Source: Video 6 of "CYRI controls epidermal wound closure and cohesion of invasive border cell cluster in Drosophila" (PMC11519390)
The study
The authors study the fly version of CYRI, a family of Rac1-interacting proteins known from mammals, in single cells and tissues. For wounding, they use a UV laser to destroy cells in the single-layered abdominal epidermis of living Drosophila pupae and film the response.

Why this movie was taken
To follow a Rac activity sensor in the epidermis when cyri is knocked down. Pupae are 18 h after puparium formation. MBT-GFP is the Rac/Cdc42-binding (CRIB) domain of the kinase Mbt fused to EGFP; it is used to report active Rac1 and Rac2, but also binds Cdc42 whatever its nucleotide state. Left: da-Gal4 control. Right: da-Gal4 driving cyri RNAi. The grey scale appears inverted (darker = more signal). Spinning-disc imaging, one frame every 30 s; the printed clock runs from -00:30 to 30:30 min:sec, with ablation of a single cell starting at 0. Scale bars 50 µm.

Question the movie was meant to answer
Where and when does the sensor signal change around the wound, and does it differ between control and cyri RNAi epidermis?

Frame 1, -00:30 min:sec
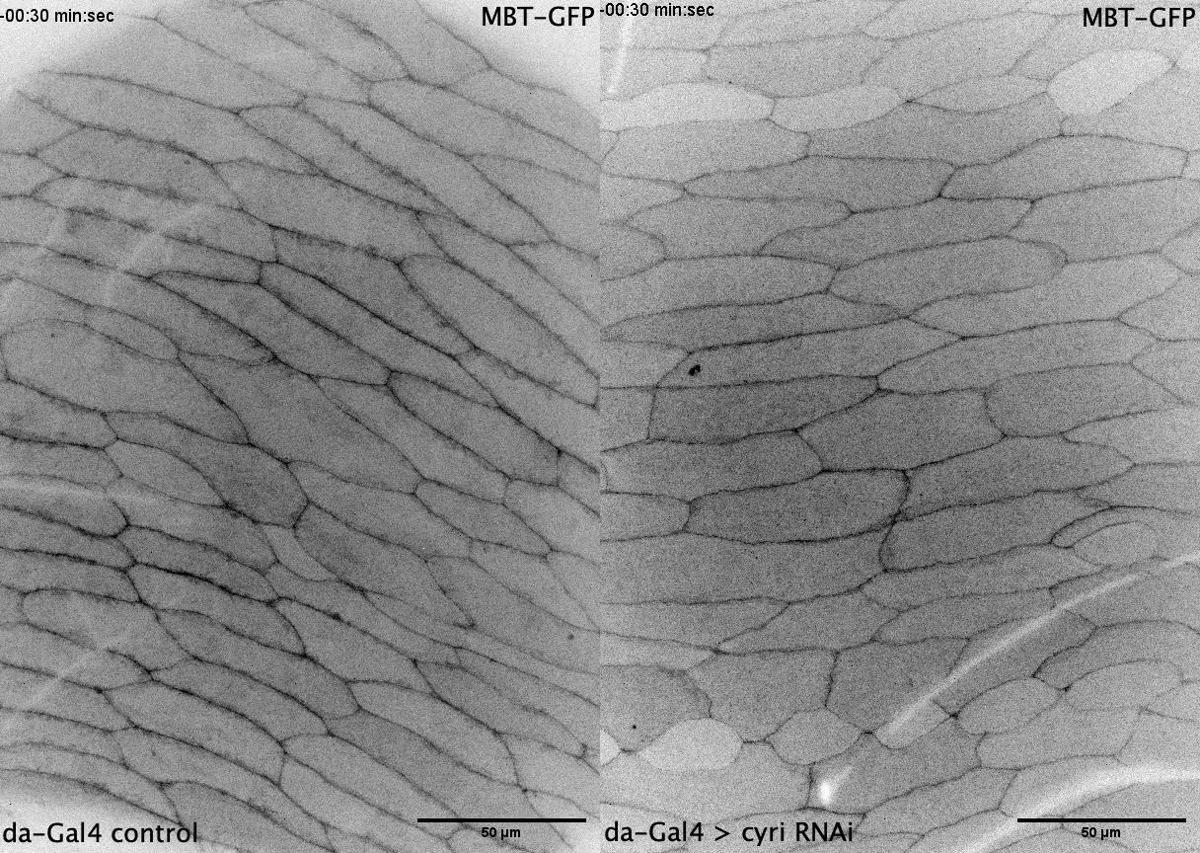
The pupal abdominal epidermis is a single sheet of large, flat, elongated larval cells joined edge to edge, intact in both animals half a minute before one cell is killed. In such sheets, neighbours of a wound typically close the gap with a contractile actomyosin cable and actin-rich protrusions. Active, GTP-bound Rac drives the protrusive part by switching on the WAVE complex, which activates Arp2/3 to build branched actin. Mammalian CYRI binds active Rac1 and opposes this signalling, so losing the fly protein might let Rac activity rise higher, spread wider or last longer; the wound will test that.

At rest, MBT-GFP sits mostly along cell-cell borders and at vertices, over a diffuse cytoplasmic pool. This fits basal Rac activity at junctions, though Cdc42 bound to the probe and two membranes meeting at each border could contribute. Control borders look darker in places and carry fine, feathery fringes, perhaps small protrusions onto neighbours; the knockdown borders look thinner and smoother. Knockdown thus brings no obvious resting rise in border signal. Whole cells differ in sensor level, with a few very pale ones in the knockdown, probably reflecting expression, so each cell is best judged against its own baseline after wounding.

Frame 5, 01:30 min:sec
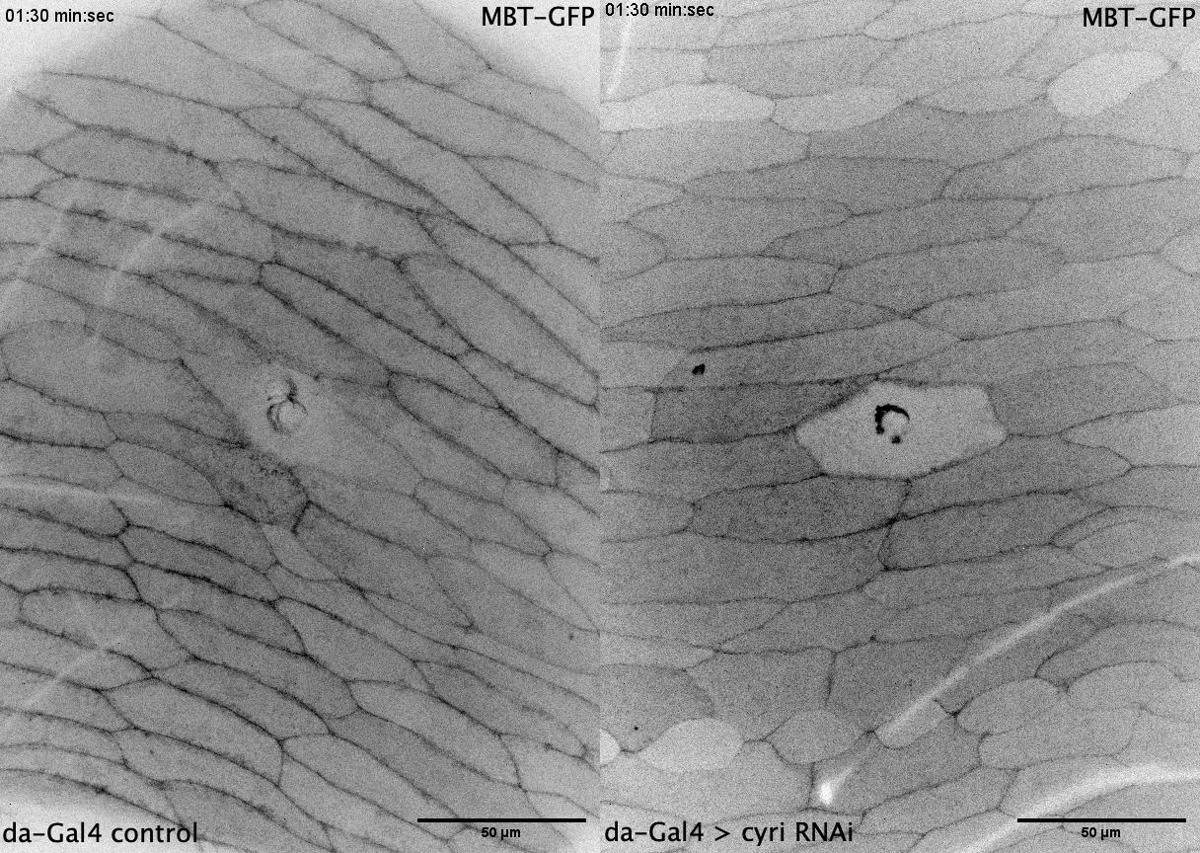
The targeted cell in each animal has been ruptured, though not in step. The knockdown cell carries a burn scar at time 0 and loses its diffuse MBT-GFP over the next minute, probably because soluble sensor leaks through the torn membrane. The control cell shows its scar and pales around it only at 01:30, so its visible lysis lags by over a minute and equal clock times are not equal wound ages.

The knockdown wound keeps its cell-shaped outline, so the neighbours have not yet closed in. They still line it with sensor, and a diffuse patch develops in the upper-left neighbour beside the wound; this could be early local Rac activation. In both animals, junctions around the wound and several cells away weaken at the same time, so intact cells may briefly lose sensor from their borders as the sheet is hit; a small focus shift could also blur them. In the control, a small neighbour below the wound turns darker and speckled, with one end border strengthened before the scar appears, suggesting that it responded to earlier laser damage. A genotype difference cannot be judged yet.

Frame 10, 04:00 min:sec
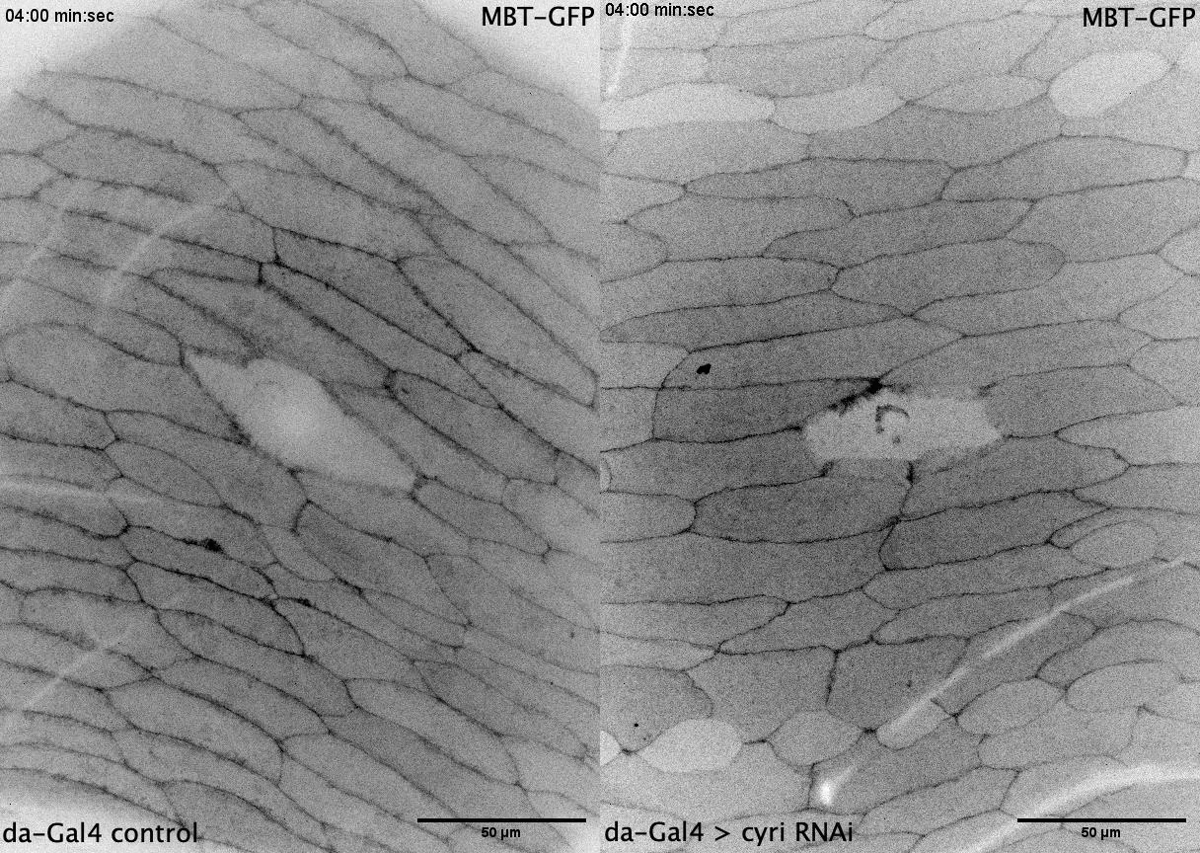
In the cyri RNAi epidermis, the neighbours have begun to close the wound. From about 03:00 the cells below it advance by roughly 3 to 5 µm, and the once smooth outline turns ragged, as expected of protrusions crawling over the remains of the dead cell. MBT-GFP builds up from about 02:30 at the upper-left neighbour's wound edge, becoming dense and fringed by 04:00. This suggests local Rac activation driving branched actin, although folded membrane or Cdc42 could add signal. The weakened nearby junctions sharpen again, so their loss was transient or partly focal.

The control cell goes on emptying its sensor until about 04:00, and a still paler disc begins to form over its burn site, perhaps a plug or detached patch at the ablation point. Its small speckled neighbour fades to baseline. By 04:00 the control's lower-left wound edge darkens, while a focus on a junction a few cells away has grown since 02:30, so the response is not confined to the margin. The control wound is over a minute younger and was only faintly lined, so the knockdown's lead may reflect wound age rather than CYRI loss.

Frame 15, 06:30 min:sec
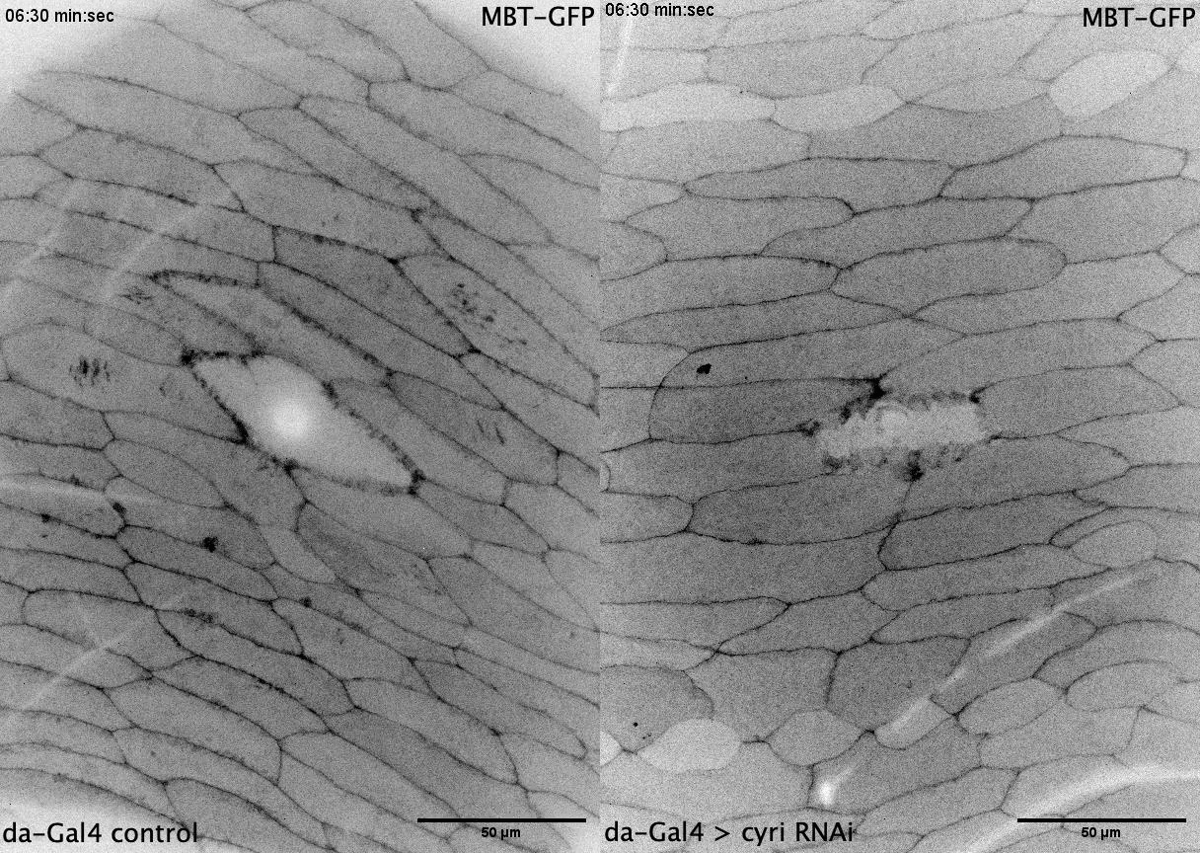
The knockdown neighbours now spread quickly over the dead cell: the uncovered area nearly halves, from about 910 to 530 µm², mostly because toothed sheets move in along both long sides, while the wound ends move in by about 4 to 5 µm. Their MBT-GFP spreads from the upper-left neighbour to the other edges, as expected if Rac is being activated where cells face the dead one.

In the control, sensor enrichment starts in patches around 04:30 to 05:00 and becomes a nearly continuous feathery rim by 06:30, yet the gap shrinks by less than a tenth. The control margin is now about as old as the knockdown's was at 04:00 or older, so age alone does not easily explain the knockdown's earlier advance. Wound shape and damage could, with one wound each: the pale disc over the control's burn site is growing fast and already spans much of the gap's width.

From 05:00, several intact control cells also form clusters of short parallel streaks away from their borders, perhaps surface ruffles or membrane folds recruiting sensor. The knockdown shows no matching clusters; its signal stays concentrated at the wound.

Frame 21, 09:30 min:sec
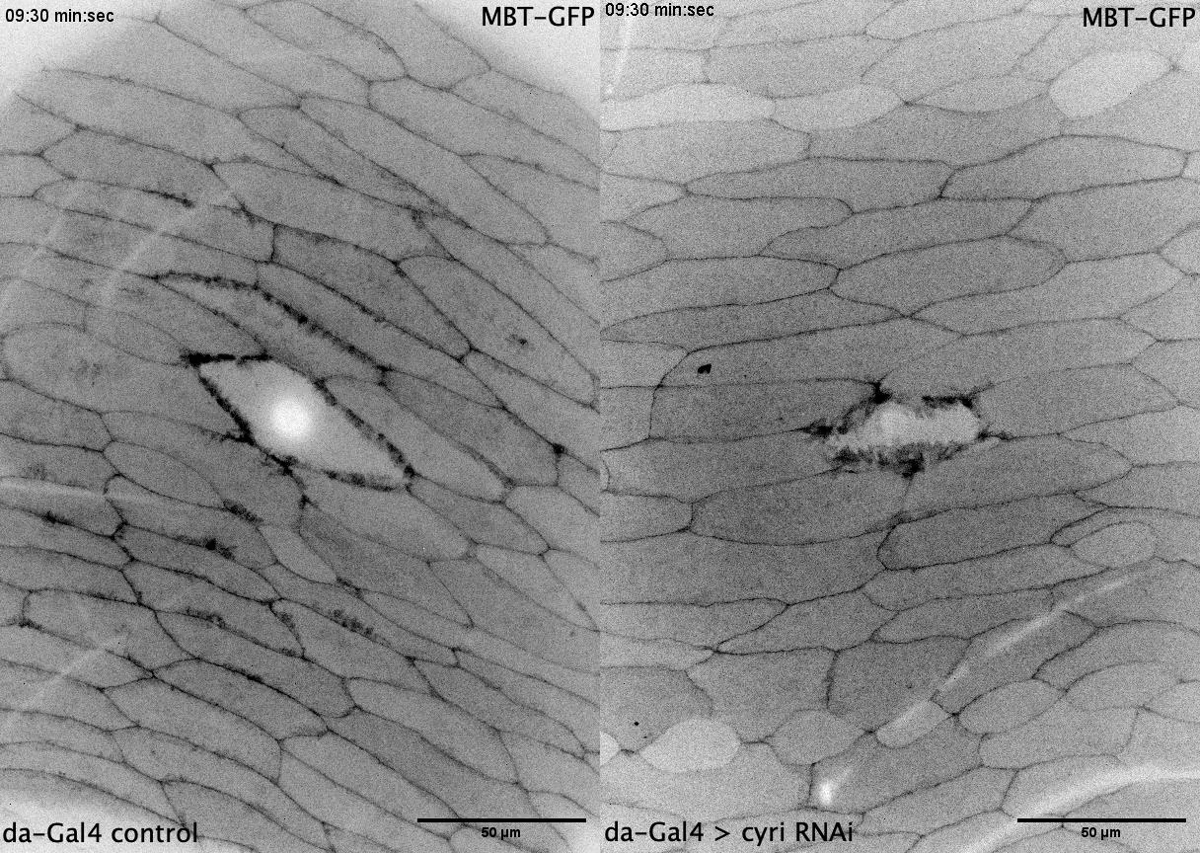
Neighbours of both wounds now hold the sensor in a dense margin, consistent with sustained Rac activation where they face the dead cell. In the control, the feathery rim thickens into an almost unbroken band, strongest along the left edges, while the gap loses only about an eighth of its area, mainly in length. In the knockdown, the lower neighbours push a comb of sensor-rich teeth into the gap, which loses about a third of its area, shortening by about 10 µm and narrowing slightly. These are probably actin-based protrusions, though actin is not labelled. The knockdown remains ahead in closure, but its rim is not clearly stronger.

The control response also reaches beyond the margin: from about 07:00 to 08:30, the far border of the neighbour above the wound becomes thick and fringed. Second-row cells may be protruding as that neighbour is pulled forward, or a signal may be spreading between cells. The knockdown shows no comparable second-row band, and many of its distant borders look fainter, perhaps partly through focus. The control's first streak clusters, left and upper right of the wound, fade, while new ones form along borders several cells below it, so each is short-lived but the response goes on.

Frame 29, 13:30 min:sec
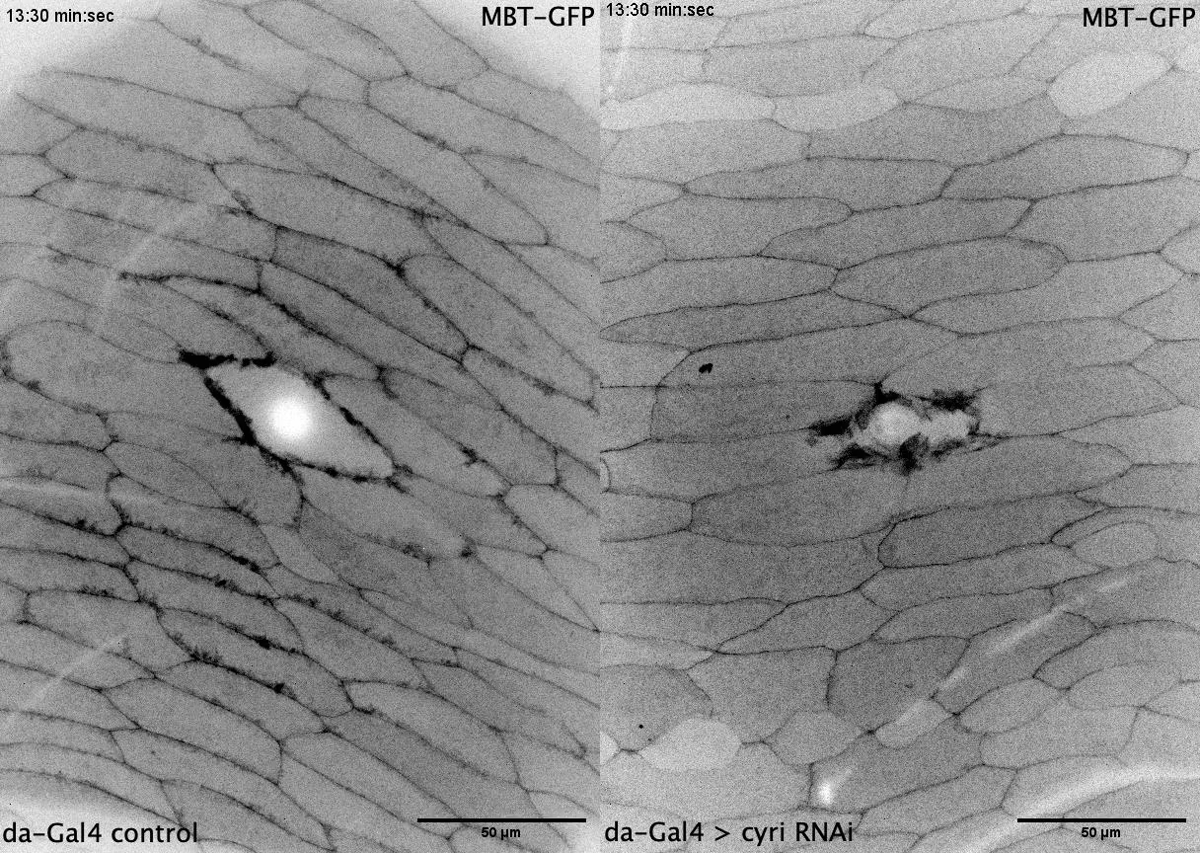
The control epidermis now recruits MBT-GFP far beyond the wound, suggesting Rac-driven protrusion across several cell rows. The streak clusters below the wound grow and merge along borders several cells below and left of it, which by about 11:00 are thick and feathery. They resemble protrusions extended under or over neighbours; later in metamorphosis these larval cells do migrate with apical, lamellipodia-like protrusions that overlap their neighbours (PMC3314956). Cells could be responding to tension as the sheet shifts, or to a signal passed between cells. The margin becomes denser and clumpier, while the right end advances by about 3 to 5 µm.

The knockdown's neighbours keep the sensor concentrated at the wound. Their dense protrusions reach farther over the dead cell and nearly divide the remaining gap, leaving a rounded clearing over the burn scar and a smaller one beside it. Distant borders stay thin, so this pair gives no support for CYRI loss spreading Rac activity wider. Closure remains ahead in the knockdown, but differences between animals or in laser damage could explain both contrasts.

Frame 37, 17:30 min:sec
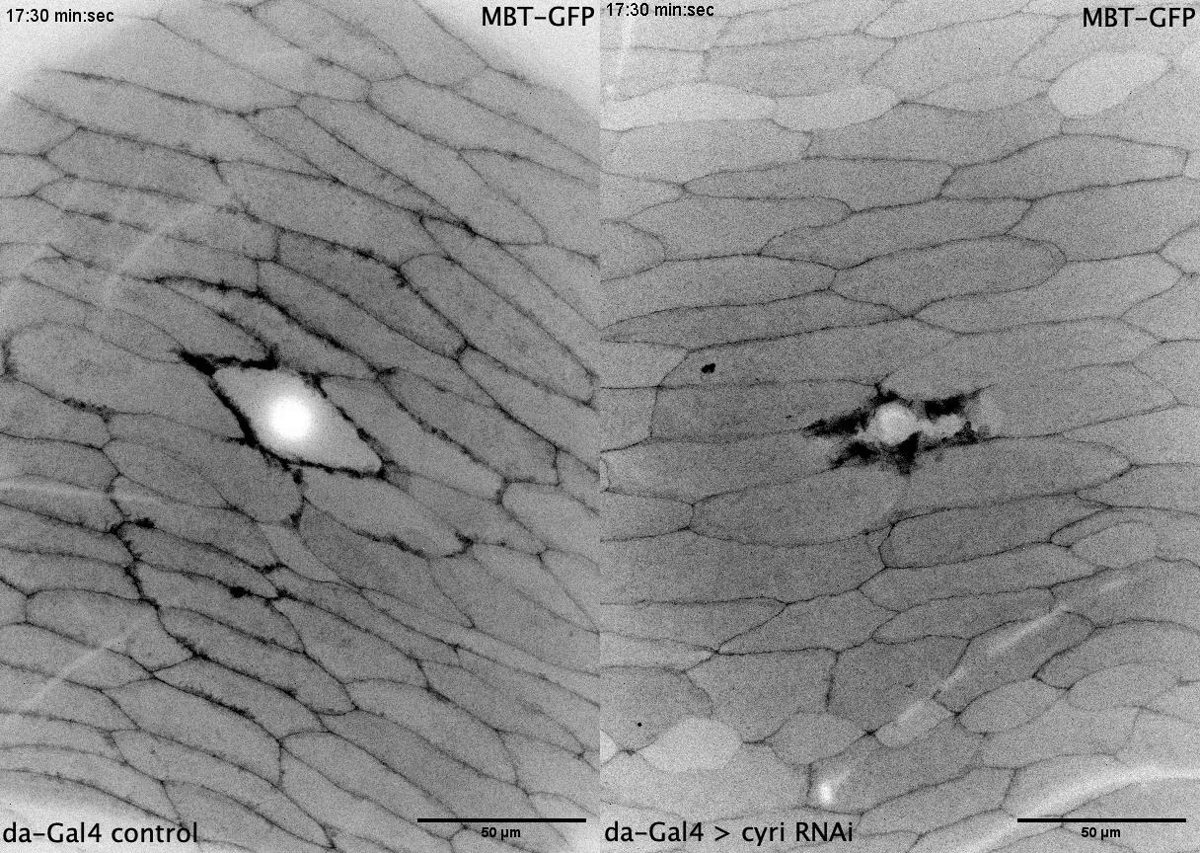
The control's distant response is reorganising rather than simply spreading, as expected if Rac activity is transient and cells keep remodelling their edges. In the rows below and left of the wound, the fringes along the cells' long sides thin out. From about 15:00, MBT-GFP instead strengthens along a chain of short end borders linking several rows, while some streak clusters shrink into compact spots. Successive protrusion and retraction at different edges could explain this, as could tension focusing on cell ends; condensing membrane folds might account for the spots. At the wound, the rim stays dense but its total sensor has levelled off, while the right end of the gap moves in by about 4 µm and the upper left end hardly moves.

In the knockdown, the neighbours keep filling the gap, which loses another quarter of its area. Their fine teeth merge into broader sensor-rich patches that close mainly the clearing beside the burn scar, now a narrow strip; the rounded one over the scar shrinks only slightly. Distant borders remain thin. Sensor at the wound is still climbing here while the control's has plateaued, a first hint that recruitment lasts longer without CYRI, though wound age, damage and expression differ.

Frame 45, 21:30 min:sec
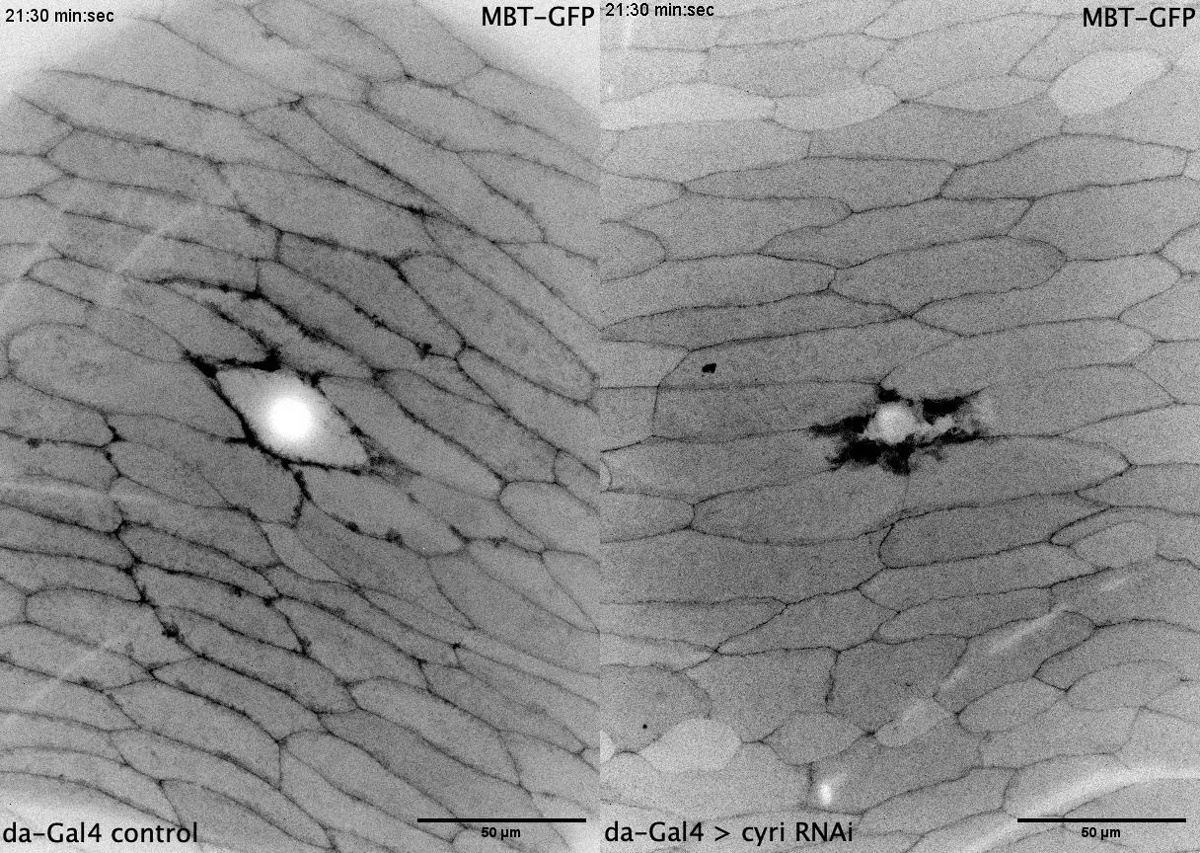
The control neighbours are now zipping the wound shut from one end, probably as protrusions from facing cells meet. The right end of the gap moves in by about 4 µm, leaving feathery MBT-GFP streaks where the tip had been. The rim stays dense on the left but thins along the upper right edge, so the sensor response is becoming uneven around the margin.

Farther out, the control response changes sites without subsiding. The chain of end borders below and left of the wound loses much of its thick fringe and some of its foci, while other end borders, including one to the left, sharpen, a compact spot appears on a junction above and right, and borders above and to the lower right gain signal. This supports brief, local Rac activity recurring in different cells over a steadily spreading wave, though membrane folds could contribute.

In the knockdown, neighbours merge their patches into a dense mass below the scar, which is still gaining sensor. The strip beside the scar becomes broken, so cells are probably covering the last of the dead cell there. The rounded clearing over the scar stays about 10 µm wide and just as pale, so something at the burn may resist being covered. Most distant borders remain quiet.

